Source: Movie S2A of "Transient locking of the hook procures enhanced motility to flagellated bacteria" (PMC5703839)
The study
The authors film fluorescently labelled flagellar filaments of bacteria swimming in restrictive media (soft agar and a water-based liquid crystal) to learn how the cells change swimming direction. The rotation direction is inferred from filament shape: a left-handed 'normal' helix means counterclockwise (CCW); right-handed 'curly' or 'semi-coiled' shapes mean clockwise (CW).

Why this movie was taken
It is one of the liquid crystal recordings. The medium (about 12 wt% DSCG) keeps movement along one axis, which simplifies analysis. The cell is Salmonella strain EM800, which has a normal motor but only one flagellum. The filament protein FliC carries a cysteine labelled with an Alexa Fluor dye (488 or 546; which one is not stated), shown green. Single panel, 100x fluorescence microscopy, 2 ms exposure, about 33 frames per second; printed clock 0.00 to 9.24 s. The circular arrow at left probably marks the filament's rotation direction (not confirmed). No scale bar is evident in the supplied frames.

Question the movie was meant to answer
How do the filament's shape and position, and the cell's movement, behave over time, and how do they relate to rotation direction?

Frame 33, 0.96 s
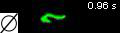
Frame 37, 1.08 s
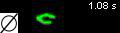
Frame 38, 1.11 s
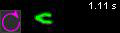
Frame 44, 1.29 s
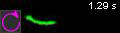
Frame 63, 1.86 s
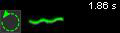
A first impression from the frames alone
The filament driving the backward swim is nearly as long as the normal helix, but almost waveless, which fits a semi-coil poorly. Seen: once turned over, the filament is a nearly straight, continuous band (1.32 and 1.56 s). By eye its end-to-end length is about 90-95% of the wavy form before the fold and after 1.83 s. The long waves are almost gone, and the cell moves opposite to its first heading. Known: semi-coiled filaments have a shorter pitch and larger diameter than normal ones, so the same contour should look much shorter along the axis, and shorter still if wrapped round a body. Curly filaments have short pitch and small diameter and lose less axial length. Inference: during the backward swim the filament is more likely curly, a mixture of forms, or a stretched or near-straight state than a full semi-coil or tight wrap. The clockwise label rests on shape, so the identity of this shape matters.

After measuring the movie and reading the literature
Backward-swim filament is curly, as the authors say
In this one reversal the filament that pushes the bacterium backwards looks almost straight because it has taken a tight, shallow "curly" shape rather than a wide coil, and the paper already says so for this very movie.

A bacterial filament can snap between helical forms when its motor reverses. The first reader saw that during the backward swim the filament is almost as long as the normal helix but lacks its long waves, and argued that this suits a curly form better than a semi-coil. Both hold for this episode, and the paper already says so.

In the one clockwise episode of S2A (13 frames, 45-57), the filament spans 32.6±1.2 px, against 34.4 before and 34.5 after. Wave rms falls from 0.71-0.74 to 0.23 px. Total light inside the filament is 98% of the normal form's, so no large part is missing. The filament is not waveless: a ripple near 0.9-1.2 µm stands above a shuffled null, assuming 0.13 µm per pixel.

Simulated images of equal contour separate the forms. A semi-coil would be about 23 px long, a body wrap about 20, a straight filament about 38, curly 1 about 31 and curly 2 about 34. Observed ripple amplitude matches curly 2; the length lies between curly 2 and curly 1. Some curly form is 95% likely; the subtype is less sure. S1A, in agar, shows the thick bright zigzag that the paper calls semi-coiled, and S2A does not resemble it by eye.

S2C repeats the pattern, so 2 of 2 measurable reversals agree; two more in S2B were too faint. One number goes the other way: in S2C brightness per column rises 28-37%, more than curly predicts, along with total light. Focus may explain it, but this is untested. Handedness, rotation direction and cause were not seen.

The source paper describes this movie directly. Step A5 of Fig. 3 is the 1.53 s frame, and the text says the bacterium runs with its filament in a curly conformation. Supplementary Fig. S4 shows clockwise liquid-crystal filaments only as curly 1 or curly 2, with every semi-coil from agar. The nearest other paper opened, PMC7522084, describes backward swimming with curly filaments in E. coli.

One detail goes beyond the text: the ripple seems to lengthen during the episode, from curly 2-like to curly 1-like. A check on windows of the filament supports this in S2A but only on one side in S2C, where significance is lost without the last two frames, and S2C does not shorten as expected. With two events and sub-pixel waves this stays a weak lead. Raw, faster recordings of more reversals would settle it.

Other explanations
Full semi-coil: predicts about 23 px, band SD 1.3-1.6 and about 50% more light per column; S2A shows 32.6 px, 1.03 and +5 to +17%. Fig. S4 has semi-coil symbols from agar only. <1%.
Tight wrap round the body: predicts about 20 px. <1%. A loose path alongside the body is not excluded because the body is not visible.
Straight or stretched filament: predicts about 38 px and no ripple. About 3%.
Curly 1 only: predicts 30.5-30.8 px and rms at least 0.35; frames 53-57 (31.6 px) are near it in length, frames 45-52 (33.2 px) are not. About 15%.
Curly with a remaining normal stretch, or a curly 1/2 mixture along the filament: fits the intermediate length and the lack of one pooled period; about 20%, and overlaps with the main reading.
Tilt hiding contour before the fold: lengths before and after agree within 0.1 px. <2%.
Defocus or compression: the loss of waves reverses by frame 59 and repeats in S2C. About 1%.

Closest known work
PMC5703839 (source, opened): same movie and same identification; differs only in not giving length over time or the curly subtype for S2A. Nearest other paper opened: PMC7522084 (passages): E. coli with permanently curly filaments (pitch 1.3 µm, radius 0.14 µm) swims forward and backward, and it recounts Turner et al. that a normal-to-curly bundle pushes cells backward; different strain and medium, no polymorphic change in the mutant. PMC7326100 (passages): recounts normal-to-curly reversal in swarms and shows reversal without switching. PMC3605589: abstract only. PMC1852367: not available. Left as new: nothing about the flagged claim; only the tentative curly 2 to curly 1 order.

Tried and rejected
A first simulation with too little blur (band SD 0.74) was recalibrated to the observed width at three compression levels; the ranking of forms held. Single-frame free fits sometimes locked onto 17-24 px curvature, so pooled fits with cubic removal and a shuffle null were used. S2B too faint for pitch. S1A widths mix body and filament (36-42 minor axis 9.0-12.0 px against 11.9-14.6 before), so the numbers do not separate the semi-coil and S1A is a visual contrast only. Searches for the curly 2 to curly 1 order found nothing relevant, which is weak evidence of absence.

